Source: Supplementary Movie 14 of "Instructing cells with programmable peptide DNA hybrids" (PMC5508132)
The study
The authors attach peptide signals to surfaces through DNA tethers, so that each signal can be added or removed, and test how cells respond. One part uses neural stem cells from the spinal cord of newborn (P0) CD1 mice, grown as clusters called neurospheres.

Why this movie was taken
It is a comparison for the peptide-bearing surfaces. The neurosphere sits on a surface coated with laminin, an extracellular matrix protein, not on a peptide-DNA surface. Single panel, labelled "Laminin"; live phase contrast in grey, 20x lens, no fluorescent marker. The large round body in the first frame is the neurosphere. The clock (hours:minutes) runs from 00:00 to 40:12. The caption gives one image every 6 min, but the file has 202 frames, which works out at about 12 min per frame. Scale bar 20 µm. It is not stated how long after plating filming began; the methods say cells were cultured without growth factors when testing the peptide-DNA surfaces, but do not say so specifically for this movie.

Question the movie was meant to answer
How do a neurosphere and its cells behave over time on a laminin-coated surface?

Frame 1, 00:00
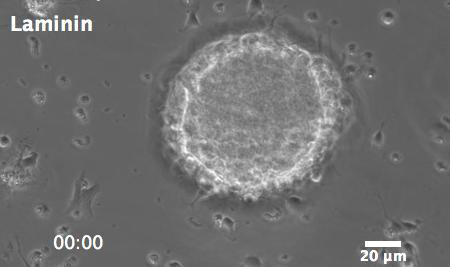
The neurosphere is a ball of neural stem and progenitor cells, usually mixed with some already differentiating, held together by cadherin contacts and matrix the cells make themselves. Here it is about 100 µm across, so it probably holds hundreds of cells, too thick for phase contrast to resolve those in its core. Laminin offers the outer cells a competing adhesion. In other work, neural progenitors bind it mainly through integrins such as α6β1, which link to actin and support spreading, process growth and migration. The movie asks whether that pull from the substrate overcomes the cohesion of the sphere and draws cells out. If growth factors are absent, which is not stated for this movie, differentiation would also be favoured.

At 00:00 the sphere is still compact, with no outgrowth of migrating cells around it. Its rim is already engaging the surface, though: cells there look loosened and uneven, and one at the lower edge sends a thin, forked process onto the laminin, with a few fine processes near the upper edge. Attachment has therefore probably begun before filming. Scattered single cells nearby, some flattened with pointed processes, show that the coating supports spreading; many small round bodies are probably unattached or dying cells.

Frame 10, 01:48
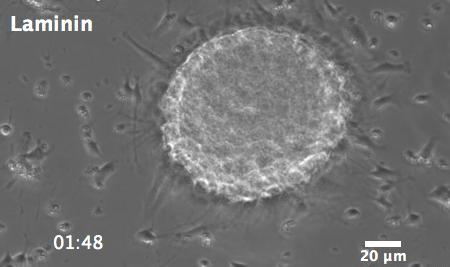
The laminin is now drawing cells out of the neurosphere. Fine processes multiply around the rim within the first 50 minutes. Elongated cells then occupy the nearby surface, and by 01:48 thin, roughly radial extensions surround much of the sphere, one at the upper left reaching nearly 30 µm. This order suggests that rim cells first grip laminin through integrins and extend actin-driven protrusions, then pull their bodies outward using myosin. The radial orientation fits free substrate on one side and crowded neighbours on the other, although a diffusible cue cannot be excluded. Some nearby cells may instead be the scattered ones already present, which also change shape and position.

The sphere still measures about 100 µm, so its cohesion holds and only a small fraction of its cells can have left. Emigration this early needs no proliferation. Shape alone cannot tell whether these bipolar cells are progenitors, young neurons or glia.

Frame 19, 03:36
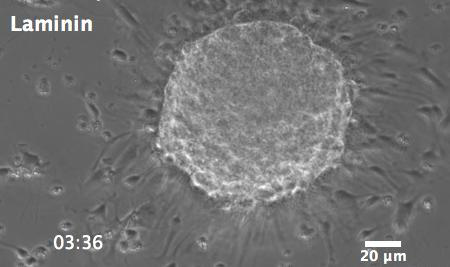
Emigration is becoming a continuous corona, and the attached cells now seem to deform the sphere itself. By 02:24 fine radial processes fan from the lower edge. They then thicken and lengthen, while elongated cells accumulate along the right and lower-left flanks, some nearly 50 µm from the rim by 03:36. Some of the outermost may be scattered cells that were already there, since these also keep moving and changing shape.

From about 02:48 the round outline turns angular, with a notch at the upper right and a corner at the lower left, and the sphere widens slightly, mainly top to bottom (roughly 95 to 103 µm). Cells still joined to their neighbours while pulling on laminin would transmit actomyosin tension into the aggregate, so it probably starts to flatten as adhesion competes with cohesion. Uneven cell loss or surface rearrangement could also reshape the edge, and height is not measured here. Proliferation is an unlikely main cause over under two hours; the thick core remains intact.

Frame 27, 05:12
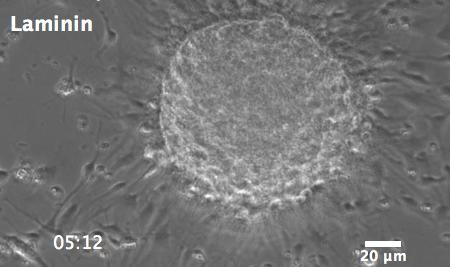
The neurosphere's margin is loosening into individual cells while its core stays cohesive. Between about 04:12 and 05:12, rounded cells become distinct along the right and lower rim, and several sit just outside the old edge on the right. Probably, cell–cell contacts there are yielding as cells exchange neighbours and reach the laminin; some round bodies could instead be dying or dividing. At the lower left, bright rim cells protrude and, from about 04:24, stretch outward into a tapered strand, as expected if anchored cells are pulling free. Emigrants crowd most densely at the upper right, and long bipolar cells gather at the lower left.

The notch and corner noted at 03:36 smooth out by about 04:12, so they were transient rim rearrangements, weak evidence for flattening. The slight further widening, to about 108 µm, and the blurred lower edge fit early spreading better. Below right of the sphere, a touching pair appears at 05:00 near where one cell body lay, possibly a division or two cells meeting.

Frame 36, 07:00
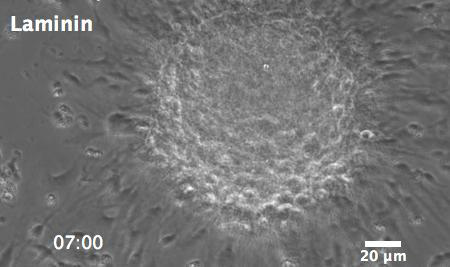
The neurosphere is now spreading into the laminin, its outer layer loosening into a skirt of separate cells. Its smooth upper rim, still a continuous line at 05:48, breaks up by 06:24 and by 07:00 is a ragged band of cell outlines. At the lower edge, rounded cells form a cobblestone margin that advances outward, and cell outlines become discernible further inside it. The body widens from about 110 to nearly 120 µm, and more from top to bottom.

Outward movement with newly resolved cells supports the flattening proposed earlier, since a thinner edge is clearer in phase contrast; a focus change could contribute, but would not add the emigrants now seen on the left. There, elongated cells occupy previously sparse laminin. A dark, soft-edged body beside the left flank at 07:00 was absent at 06:48, so a floating or loosely attached cell cluster is likelier than a protrusion grown from the rim. Probably integrin-based traction by rim cells outcompetes their contacts, whereas the unresolved core still coheres. Division may add cells, but redistribution is the likelier main cause at this speed.

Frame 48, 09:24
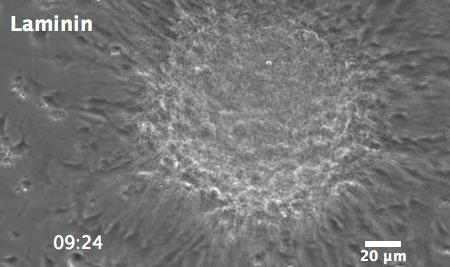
The neurosphere is now feeding a dense, radially aligned outgrowth, which expands more than the body itself. Along the lower edge, a fringe of fine parallel processes becomes denser from about 08:12 to 09:24, with elongated cells lying among and beyond them. Similar cells fill the formerly sparse left and upper-left flanks, where net movement turns clearly outward, hours after the right side. Rim cells probably extend processes over laminin, then move out along the same axis. Neighbouring processes may guide followers, but individual cells cannot be tracked well enough to show this.

The cobblestone margin advances slightly by about 07:48, then changes little at the bottom while losing its distinct rounded outlines, as expected if rim cells elongate and flatten; a focus change could contribute. The core remains unresolved. Bright round cells at the rim may be dividing, dying or detaching.

The dark body beside the left flank resolves into two or three large rounded cells by 07:12-07:24 and is gone by 07:48, as a loosely attached or passing cluster would be.

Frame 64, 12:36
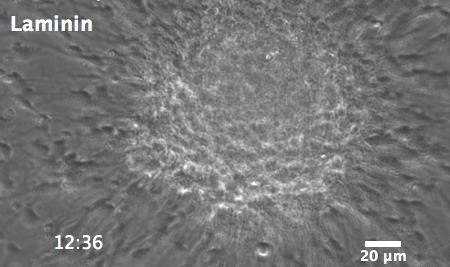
The neurosphere is now loosening from its edge inward while its footprint stays nearly constant. The body remains roughly 125-130 µm wide, yet separate cell outlines extend farther into it from the lower and side margins. The smooth arc along the upper core, still partly visible at 11:00, has broken into cellular texture by 12:00-12:36, and the unresolved core is smaller. Probably, as rim cells crawl out along the laminin, cells behind and above them move into the vacated space, so the aggregate thins without its edge advancing. Height is not measured, and focus could exaggerate the effect.

Elongated cells spread across the sparse left side, many aligned radially and some reaching the field edge by 12:36. Continued emigration is the likeliest source, though scattered cells and division may contribute.

Rounded outlines are clear again at the lower-left margin by 12:00, so their loss by 09:24 was not evidence of lasting flattening. Replacement from inside or a focus change could explain their return.

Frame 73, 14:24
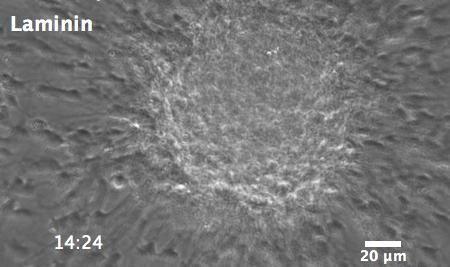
The neurosphere is now losing ground on both flanks, most visibly at the lower left, where the thick body gives way to radially arranged processes and elongated cells. The rounded cells that formed this margin at 12:36 are largely gone from their outer positions by 13:12, and by 14:24 the dense edge lies roughly 10 µm further in. The right flank withdraws by nearly as much, about 8 µm, and the bottom by about 5 µm. Opposite flanks retreat together, and a bright cell on the left flank seems to keep its place while the edge withdraws past it; both argue against a shift of the whole culture. Probably rim cells elongate and crawl out faster than inner cells replace them. Contraction of the still-cohesive remainder could also contribute, and would affect several sides at once.

The nearly constant footprint described at 12:36 therefore no longer holds. Radially aligned cells continue to occupy the left laminin, fitting continued emigration. Cell outlines do not penetrate the core further, and some inside the lower margin are less distinct, so progressive inward loosening is not supported here; focus may affect this.

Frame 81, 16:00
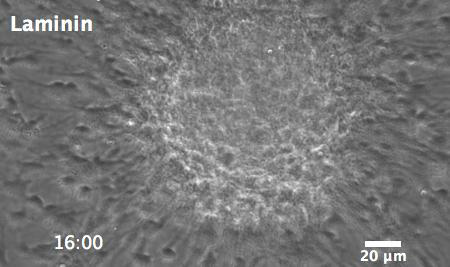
The neurosphere is now pushing a new layer of cells out over its lower fringe, so loss from the margin has given way to renewed spreading. At 14:36 the old lower edge is still a distinct line of cells. By 15:00 to 15:12 rounded cells appear beyond it, and by 16:00 a cobblestone band reaches roughly 10-15 µm further out, with part of the former edge still traceable inside. A band added outside a persisting edge argues against simple drift, and fits cells from the thick margin descending onto ground already occupied by processes. Most of the advance takes under an hour, too fast for proliferation to drive it, although a focus change may make the cells appear more abruptly.

The left and lower-left margins also regain roughly 7-8 µm, so their retreat by 14:24 was not lasting; inner cells probably refill the rim in pulses. The right flank, by contrast, stays withdrawn, so refilling is not uniform around the body. Elongated cells still surround the body, while its upper core remains unresolved.

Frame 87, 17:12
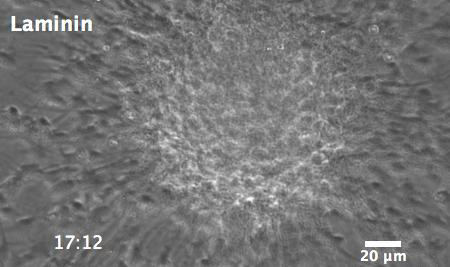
The neurosphere is turning its newly added lower layer into outgrowth. The cobblestone band that advanced by 16:00 thins from about 16:36, and by 17:12 fine parallel processes and a few remaining cell bodies occupy much of its place. The dense margin lies roughly 10 µm further in, near the older edge. This repeats the earlier loss at the lower left, and fits rim cells settling onto laminin, elongating and moving out before inner cells replace them. Focus could exaggerate the fading.

Inside, separate cell outlines now extend across more of the lower and right body, and the featureless core shrinks, so loosening or thinning has probably resumed after the pause noted at 14:24.

A bright round cell stands at the lower fringe from 16:24 to about 17:00 and is indistinct by 17:12. That duration fits mitotic rounding, but no daughters are resolved; detachment or death is equally possible. Other round bodies appear among the emigrants and remain similarly ambiguous.

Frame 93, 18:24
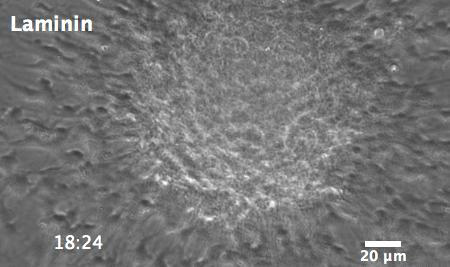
The neurosphere is refilling its lower-left margin while the bottom edge roughly holds its position, so supply from inside again appears to match or exceed loss to the outgrowth. Bright cells gather along the lower-left flank from about 17:48, and by 18:24 the dense edge there lies nearly 10 µm further out, over ground previously occupied by radial processes. Redistribution probably drives this, as in the earlier pulses, though division may contribute.

The refilled rim looks different: by 18:12-18:24 its cells form oblique streaks running along the edge, whereas emigrants beyond remain mostly radial. Cells still joined side to side may be stretched by tension along the margin, or may be sliding past one another before leaving; overlapping layers could also give this pattern.

Cell outlines in the central body are less distinct than at 17:12, so the inward loosening suggested there is not steadily progressing, unless focus has shifted. Two bright round cells at the upper right persist throughout without visible daughters, making loose attachment or death likelier than division.

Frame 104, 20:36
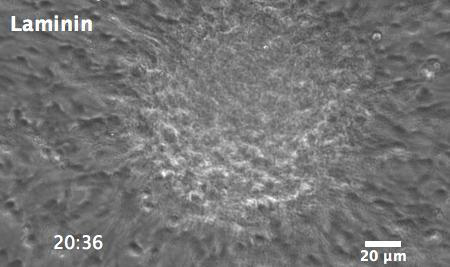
The neurosphere is again losing cells from its margin to the outgrowth, while the remaining lower body resolves into a cobblestone. The oblique streaks along the lower-left rim persist until about 19:48, then break into rounded outlines by 20:12-20:36. Sustained tension along a joined edge therefore looks less likely than a temporary arrangement of cells about to separate, though overlap or focus could also explain it. The thick edge at the lower right withdraws by roughly 10-15 µm, leaving fine radial processes and scattered cell bodies where it stood. This fits another round of emigration outpacing refilling; contraction of the cohesive core could add to it. The upper-central core stays unresolved.

A ring-like cell at the lower-left margin stays rounded from 19:36 to 20:36, and a bright cell just outside appears by 20:12 and looks double by 20:36, possibly a division but equally a dying cell. One of the two round cells at the upper right is gone by 18:48, so loose attachment suits it best; the other remains.

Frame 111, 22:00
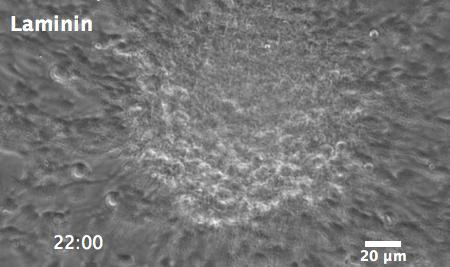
The neurosphere is refilling its lower-right flank, reversing the loss seen there by 20:36, while its bottom and lower-left edges hold their position. From about 21:00 cell bodies reappear over the radial processes at the lower right, and by 22:00 several distinct rounded cells lie roughly 10 µm beyond the withdrawn edge. At the bottom, patchy cells fill in to form an almost continuous rim by 21:48-22:00. Inner cells probably move down and outward into space left by emigrants; division could add some, and focus may sharpen their outlines. The recovery makes permanent contraction of the core an unlikely cause of the earlier retreat.

Among the emigrants on the left, two round, ring-like cells about 10 µm across stand out by 21:48, and a third by 22:00. Several rounding this close together suggests mitosis, but no daughters are resolved, so detachment or death remains possible. The double-looking cell noted at 20:36 is no longer recognisable by 20:48, which leaves its suspected division unconfirmed.

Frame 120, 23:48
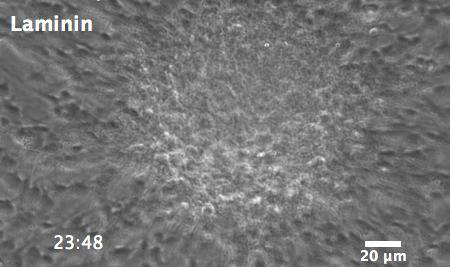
The neurosphere is again giving up its lower margin to the outgrowth, so the refilling seen by 22:00 did not last. The almost continuous bottom rim breaks up by 22:24-22:36, and by 23:48 the dense edge lies roughly 8 µm further in. At the lower right, the newly arrived rounded cells are mostly gone. A bright cell in the lower body, conspicuous from 22:24, barely moves while the edge recedes, which argues against a drift of the culture. At the lower left, fine radial processes and a smooth, striated area replace rounded cells, as expected if rim cells flatten and crawl out; focus could exaggerate the fading. These alternations suggest that supply from inside and departure stay loosely balanced. The upper core remains unresolved.

The left-hand ring-like cells lose their round form or move by 22:24. One in the lower-left outgrowth, possibly one of these, stays round to 22:36, becomes an irregular bright cluster at 22:48 and is gone by 23:12, which fits blebbing death or division. No daughters can be followed, so mitosis remains unproven.

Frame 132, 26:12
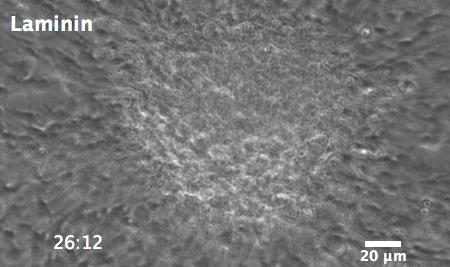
The neurosphere is losing its lower-right margin while the rest of the rim holds, so its outline becomes lopsided. Over roughly an hour from about 23:48 the dense edge there withdraws by about 10 µm, and by 26:12 fine-textured outgrowth occupies the ground and has not been covered again. The bottom moves out by a few micrometres over the same period and the left flank keeps its reach, which argues against drift and against a uniform contraction. Probably this sector sends out cells that the thick body no longer replaces; inner cells shifting toward the other side could also thin it.

Rounded cells along the lower margin give way by 25:00-25:24 to streaks running along the edge, and by 26:12 similar oblique streaks line the left flank. This pattern was seen around 18:24 too, so it is probably a recurring rim state, with cells stretched or sliding before departure. Overlap or focus could mimic it.

On the right, a bright strand extends outward by 24:36, is strongest near 25:00 and fades by 26:12, perhaps a file of cells leaving and then flattening.

In the lower-right outgrowth, a few small round bodies recur and shift position, often in pairs. Each is only about 4 µm wide, so fragments of a dying cell seem likelier than daughters. The upper core stays unresolved.

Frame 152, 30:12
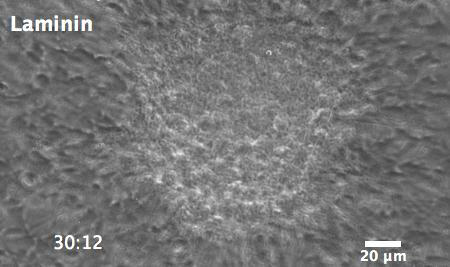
The neurosphere's lower-left and bottom rim rearranges again with little net gain, while its lower-right side stays withdrawn. The oblique streaks at the lower left persist to 26:48. By 27:36 they give way to a short, clumped rim, with fine radial processes on the ground outside. Rounded cells gather at the lower rim by 28:48, and by 30:12 the bottom edge lies at most a few micrometres beyond its 26:12 position, a change no larger than its usual fluctuation. Inner cells probably replace those that crawl away here, but not at the lower right. A small bright body on the upper core barely moves, which argues against drift. On the right flank, fine parallel processes fan outward.

The outgrowth itself is slowing. Net outward movement of the emigrants is now only about 1-2 µm/h, against 5-7 µm/h between about 08:00 and 12:00, although the cells still shift about. Crowding on laminin that is already occupied is a likely reason; fewer departures or differentiation could also slow it.

Several large rounded cells stand out among the left and lower emigrants at 26:48 and are gone by 27:36. Mitosis could be this brief, but without visible daughters, loosely attached cells passing through are equally plausible. The small round bodies at the lower right fade from view over a similar period, as fragments would if shed or cleared. The upper core stays unresolved.

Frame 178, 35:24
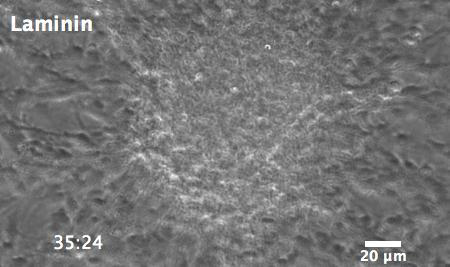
The neurosphere stays lopsided, with its lower-right sector reduced to a thin margin that merges into the outgrowth. The dense edge there remains more than 10 µm inside its position before 24:00, and the right flank has crept in by a few more micrometres. From about 32:00 an oblique band of bright cells cuts inward from the right flank. It fades around 33:36-34:36, and by 35:24 it runs about 75 µm from the lower body out among the emigrants. Below it the tissue is finer-textured, so the band probably marks a step between thicker and flattened tissue, or a file of cells leaving. Height is not measured, so focus or overlap remain alternatives.

At the lower left, rounded rim cells at 32:00 give way to an oblique edge by 34:36, with radial processes outside, while the edge itself holds its reach. The bottom edge roughly holds. By 35:00 a broad smooth area bordered by long processes appears among the left emigrants, perhaps a flatter cell, though its fate is unknown.

Outlines in the central body are less distinct again, so their higher reach around 30:12 was not steady progress. Two small bright bodies appear over the core by 35:00, probably dying cells or debris on its surface. Several round cells come and go among the emigrants, without traceable daughters.

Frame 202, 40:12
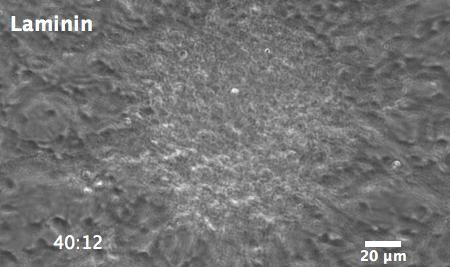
By the end of the movie the neurosphere is a low-contrast mound grading into the carpet of emigrants, not a ball with a sharp edge. The oblique band on the right breaks up by 36:12, and by 37:00 rounded cells form a cobblestone on both lower flanks. On the lower right these cells do not restore the lost ground: the dense edge still lies over 10 µm inside its position at 23:48. Since about 12:36 the right and lower-right margins have together drawn in by roughly 15 µm, whereas the lower left has moved out by nearly 10 µm. The rim's rounded outlines fade by 38:36, partly return at 39:24, and by 40:12 the left flank trails outward in streaks. The body's contrast with its surroundings is little more than half its starting value, which fits thinning, although height is unmeasured and focus or the denser surroundings may contribute.

Among the left emigrants, the smooth area present since 35:00 remains in place, roughly 35 µm across. Such persistence suits a well-spread, perhaps glial, cell better than a passing gap, but without markers its fate is unknown. One small bright body on the core has barely moved since 35:24. Clusters of small bright bodies recur at the lower left, more like dying cells than traceable divisions.

Over 40 hours, laminin supports outward migration that is strongest in the first half-day and then slows: by now the left emigrants show almost no net outward movement and the right ones about 2 µm/h, though cells still shift about. A dense remnant persists.

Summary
A neurosphere on laminin is a contest between adhesions: contacts within the ball hold it together, while laminin, probably bound through integrins (α6 and β1 mediate mouse neurosphere cells' response to laminin, PMC2496909), gives rim cells traction to leave. At 00:00 the sphere is compact, about 100 µm across, with a few processes on the surface. Emigration starts on the right and lower sides, where radial processes and elongated cells are dense by 03:36; the left fills only after about 05:00. From about 05:00 to 07:00 the rim loosens into separate cells and the body widens to nearly 120 µm. By 12:36 it measures about 125-130 µm, and emigrants reach the field edge. Outgrowth is strongest early: net outward movement is about 8 µm/h on the right in the first 8 hours and 6-7 µm/h on the left at 08:00-12:00, then falls to 2 µm/h or less at the end, perhaps because the laminin becomes crowded. After 12:36 the margin loses and regains cells locally and irregularly, but it also shifts for good: the right flank withdraws from about 13:00, the lower right by about 10 µm soon after 23:48, and the lower left creeps outward. Early outgrowth is too fast to need proliferation; later division may contribute. By 40:12 a low-contrast mound grades into a carpet of emigrants, so the aggregate has probably flattened, but incompletely.

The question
The movie answers partly. It clearly shows that a neurosphere on laminin attaches, sends out radial processes, releases many migrating cells and loses its sharp boundary: compare 00:00 with 03:36, 07:00, 17:12 and 40:12. It also shows that dispersal slows and is incomplete, since a dense remnant persists at 40:12. Thinning is inferred, from body contrast falling by nearly half, because height is not measured and focus affects contrast. Cell identity, division, death and the molecules involved are not resolved without markers. With one sphere and no uncoated surface, the movie cannot prove that laminin causes the migration. In the companion movie of a neurosphere on the IKVAV peptide surface (Supplementary Movie 6), the sphere extends pointed multicellular lobes and by about 20-25 h spreads mainly as a close-packed sheet with few single emigrants, whereas on laminin many separate elongated cells leave within about 4 h. That contrast rests on one sphere each.

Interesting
1. The outgrowth becomes lopsided. The right and lower-right margins withdraw by roughly 15 µm after 12:36 (compare 12:36, 23:48, 26:12, 40:12) while the lower left advances by nearly 10 µm. The side that released cells first may simply have emptied first. Fairly sure of the shift; unsure of the cause. Test: sparse nuclear labelling and confocal time-lapse to count cells leaving each sector.

2. The margin elsewhere loses and regains cells (14:24, 16:00, 20:36, 22:00, 23:48), and its cells switch between a rounded cobblestone and streaks along the edge (18:24, 26:12). The position changes are mostly 5-10 µm, last an hour or so and follow no clear period, so they may be random exchange rather than coordinated bursts, and focus may exaggerate them. Low to moderate confidence. Test: membrane and N-cadherin imaging, laser cuts to measure tension, myosin inhibition and a division blocker.

3. A smooth, flat patch roughly 35 µm across stays in place among the left-hand emigrants from 35:00 to 40:12. It could be a spread glial cell: in another neurosphere study, glia migrated furthest and formed a bed for neurons (PMC8340405). It could also be a gap. Low confidence. Test: fix after filming, stain for GFAP, βIII-tubulin, Olig2 and nestin, and match to tracked cells.

